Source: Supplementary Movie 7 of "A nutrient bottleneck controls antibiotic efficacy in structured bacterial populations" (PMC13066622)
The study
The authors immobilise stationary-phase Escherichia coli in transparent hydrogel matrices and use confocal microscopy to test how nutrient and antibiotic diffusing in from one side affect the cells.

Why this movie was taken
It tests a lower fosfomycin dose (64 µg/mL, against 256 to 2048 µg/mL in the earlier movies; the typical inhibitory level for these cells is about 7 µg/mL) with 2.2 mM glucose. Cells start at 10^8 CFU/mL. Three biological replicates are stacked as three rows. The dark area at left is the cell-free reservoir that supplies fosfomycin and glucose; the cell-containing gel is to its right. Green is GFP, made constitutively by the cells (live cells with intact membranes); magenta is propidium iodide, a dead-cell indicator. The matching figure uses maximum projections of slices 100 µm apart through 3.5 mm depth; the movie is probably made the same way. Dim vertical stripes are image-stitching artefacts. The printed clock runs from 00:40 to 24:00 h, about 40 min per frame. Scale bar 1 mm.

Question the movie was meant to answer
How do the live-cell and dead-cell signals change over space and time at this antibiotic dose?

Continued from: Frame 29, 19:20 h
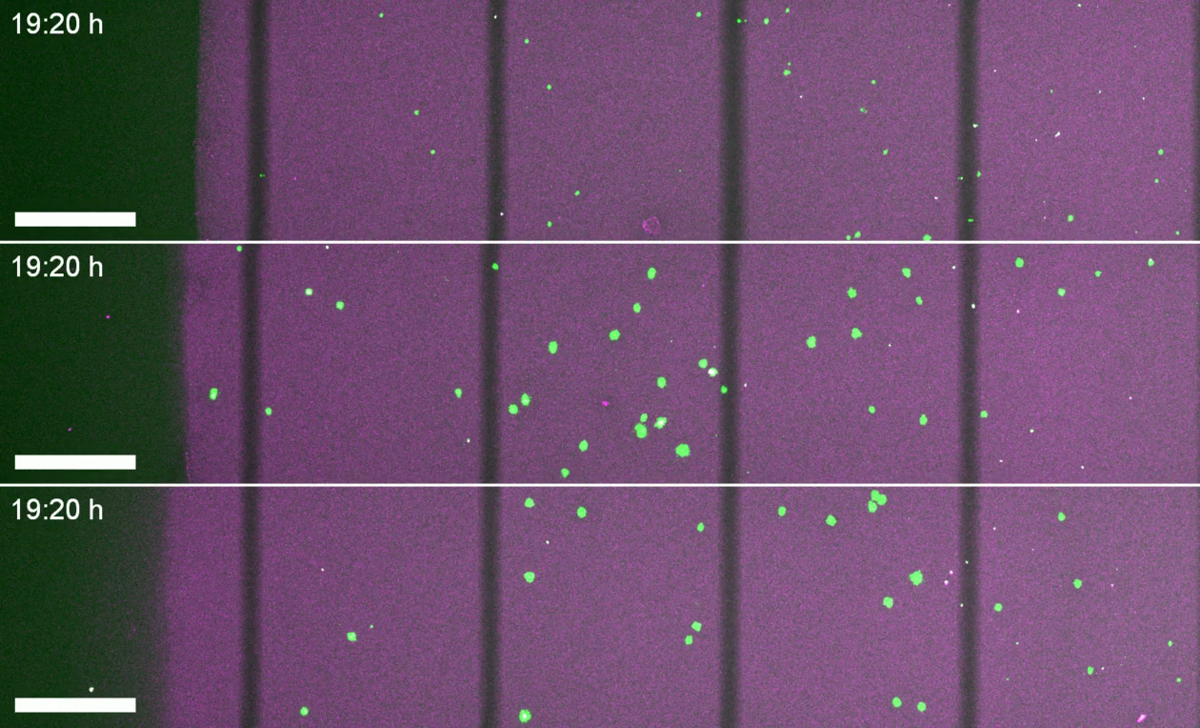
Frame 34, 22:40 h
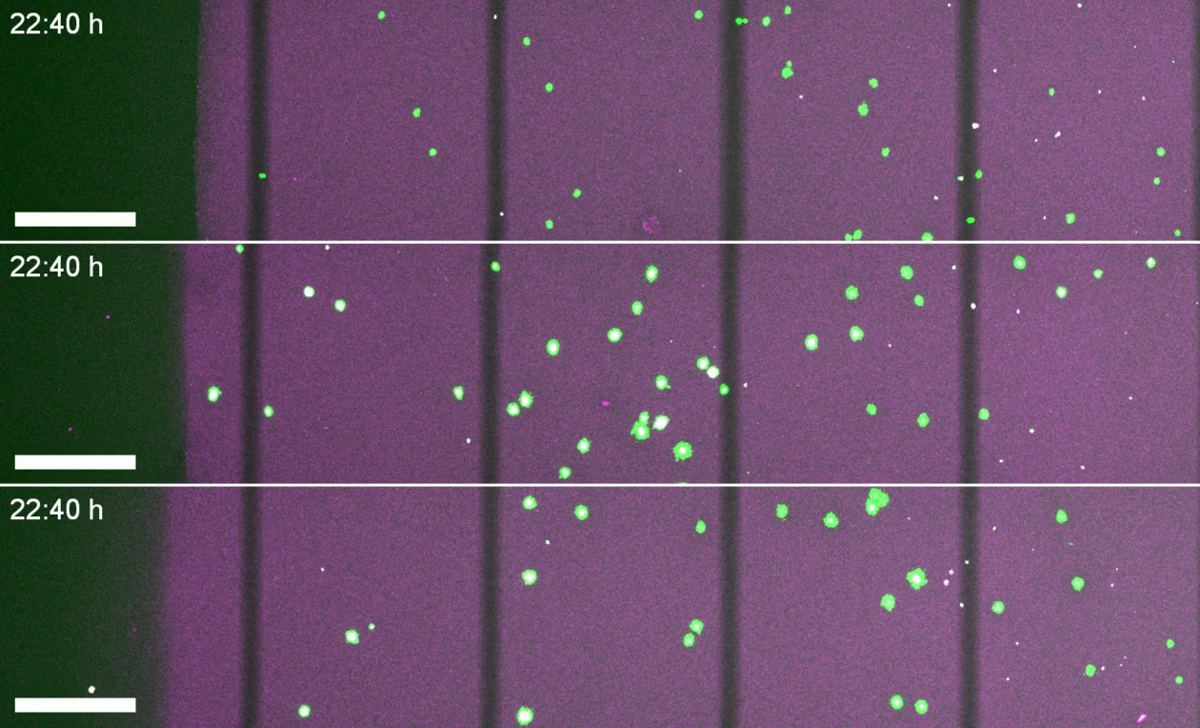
Death is now spreading through many of the survivor colonies, often from the inside, while they keep expanding. In the middle and bottom replicates, propidium iodide rises from about 20:40 and by 22:40 fills the centres of many colonies, leaving GFP-rich rims. Volume doubling has meanwhile slowed to about 2.3 hours. Some rims have become lobed, as if dividing cells push unevenly into the gel. This pattern fits dense clones whose outer cells use up oxygen or glucose before the core gets any, although a colony's thicker centre, or GFP leaking into the dead-cell channel, could exaggerate it.

Size is not the whole story: some modest colonies near the reservoir stain almost throughout, while similar or larger ones deeper in stay mostly GFP-rich. Overall, colonies in the first 4 mm are stained over about a quarter of their area, against about a tenth deeper in. Glucose should be most available near its source, so this hints that drug exposure contributes, though age may too. The lightly stained neighbour I used at 19:20 as a contrast has now stained too.

The top replicate's younger colonies widen about 1.6-fold without clear dead cores, apart from small points that were already stained, fitting a size- or age-dependent onset.

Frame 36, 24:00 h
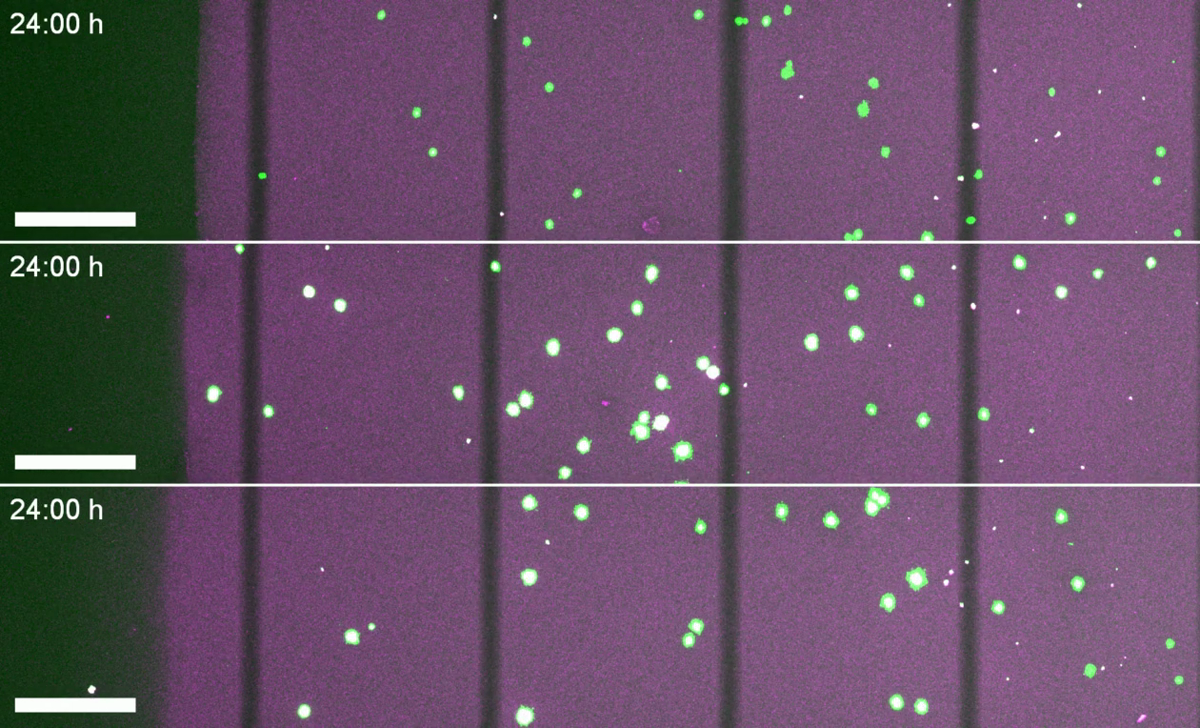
The survivor colonies are now dying outward faster than they expand. In the middle and bottom replicates, propidium iodide spreads from the centres towards the edges over 80 minutes, leaving many colonies only a thin GFP-rich rim, while most barely widen. Deeper colonies that were mostly GFP-rich at 22:40 also gain stained cores, so this death is not confined to clones near the reservoir. Small spikes on several rims suggest that outer cells still divide and push into the gel. Starved, oxygen-poor cores remain a plausible cause, but slow killing of partly resistant cells is possible too, and bright overlapping signals may exaggerate the stained area.

The top replicate's smaller colonies enlarge slightly and stay mostly GFP-rich, again fitting an effect of size or age.

At 24 hours, then, this dose has permeabilised most of the visible population but not prevented rare outgrowth in all three replicates. Whether those clones carry resistance mutations needs retesting or sequencing.

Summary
Starved, gel-held *E. coli* die from fosfomycin mainly when they try to build wall, so killing should depend on glucose as well as drug; neither was imaged. Cells stayed GFP-rich with almost no propidium iodide until about 02:00. Death then spread inward from the reservoir, reaching 6–7 mm by 04:00. In the middle and bottom replicates a fairly sharp front formed, then moved deeper by about 0.25 mm per frame until 08:40–10:00, when GFP-rich bulk cells were lost from view. A band of cells just ahead of it brightened in GFP by 20–30% before dying. Probably, waking cells held back glucose until they died, letting the next layer wake. The top replicate stained later and without a sharp front, but ended nearly as stained.

Killing was not complete. From 10:40, rare cells grew into compact GFP-rich colonies, later in the top replicate, while the bulk never recovered. A few stained early and stayed small. From about 18:40, propidium iodide appeared inside larger colonies, and by 24:00 many in the middle and bottom replicates had stained centres with thin GFP-rich rims.

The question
The movie answers the descriptive question clearly. The live signal is initially uniform (00:40), then gives way to the dead signal from the reservoir inward (06:40), and the dead signal covers nearly the whole visible gel by 09:20. Residual GFP in the stained gel means that bulk death cannot be counted exactly; much of it is probably leaked protein, because the cell-free reservoir also brightens. Scattered live colonies then grow in all three replicates (19:20), many gaining dead-cell signal by 24:00. Thus 64 µg/mL kills most visible cells but does not prevent rare outgrowth. Why is answered only partly. The authors' other movies help: without glucose, 2048 µg/mL kills almost no cells, and ten times more cells hold the front to about 3 mm over 24 hours. But this movie has no view deeper than about 8.5 mm, and no test of resistance.

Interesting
1. Growing colonies are rare: roughly 25–35 per replicate (19:20), among perhaps six million imaged cells, or about 5 in a million. They grow even 0.25 mm from the reservoir, doubling every 1.4–1.7 hours. This fits pre-existing resistant mutants, such as transporter loss. However, the authors' 16 µg/mL movie has several times more colonies, so susceptibility is probably graded rather than all-or-none; moderately sure. Test by recovering colonies, measuring their inhibitory concentration and sequencing *glpT*, *uhpT* and their regulators.

2. Propidium iodide is strongest just behind the front, not beside the reservoir (06:40, 09:20), by about a quarter. The GFP-bright band ahead of the front is brighter by a similar amount, so those cells may have grown more before lysing; older dead cells may instead have lost stained DNA. Low to moderate confidence. Test by varying glucose and using a growth-rate reporter.

3. Colonies stain from the centre while their rims grow spikes (24:00). Starved or oxygen-poor cores are plausible, as is slow killing of partly resistant cells. Staining starts earlier near the reservoir, where glucose should be richest, and colonies of the same width stain much less at 16 µg/mL, which favours a drug contribution; low to moderate confidence, because thickness and signal overlap exaggerate cores. Test with optical sections, oxygen sensors, and washing out drug or adding glucose at 18 h.

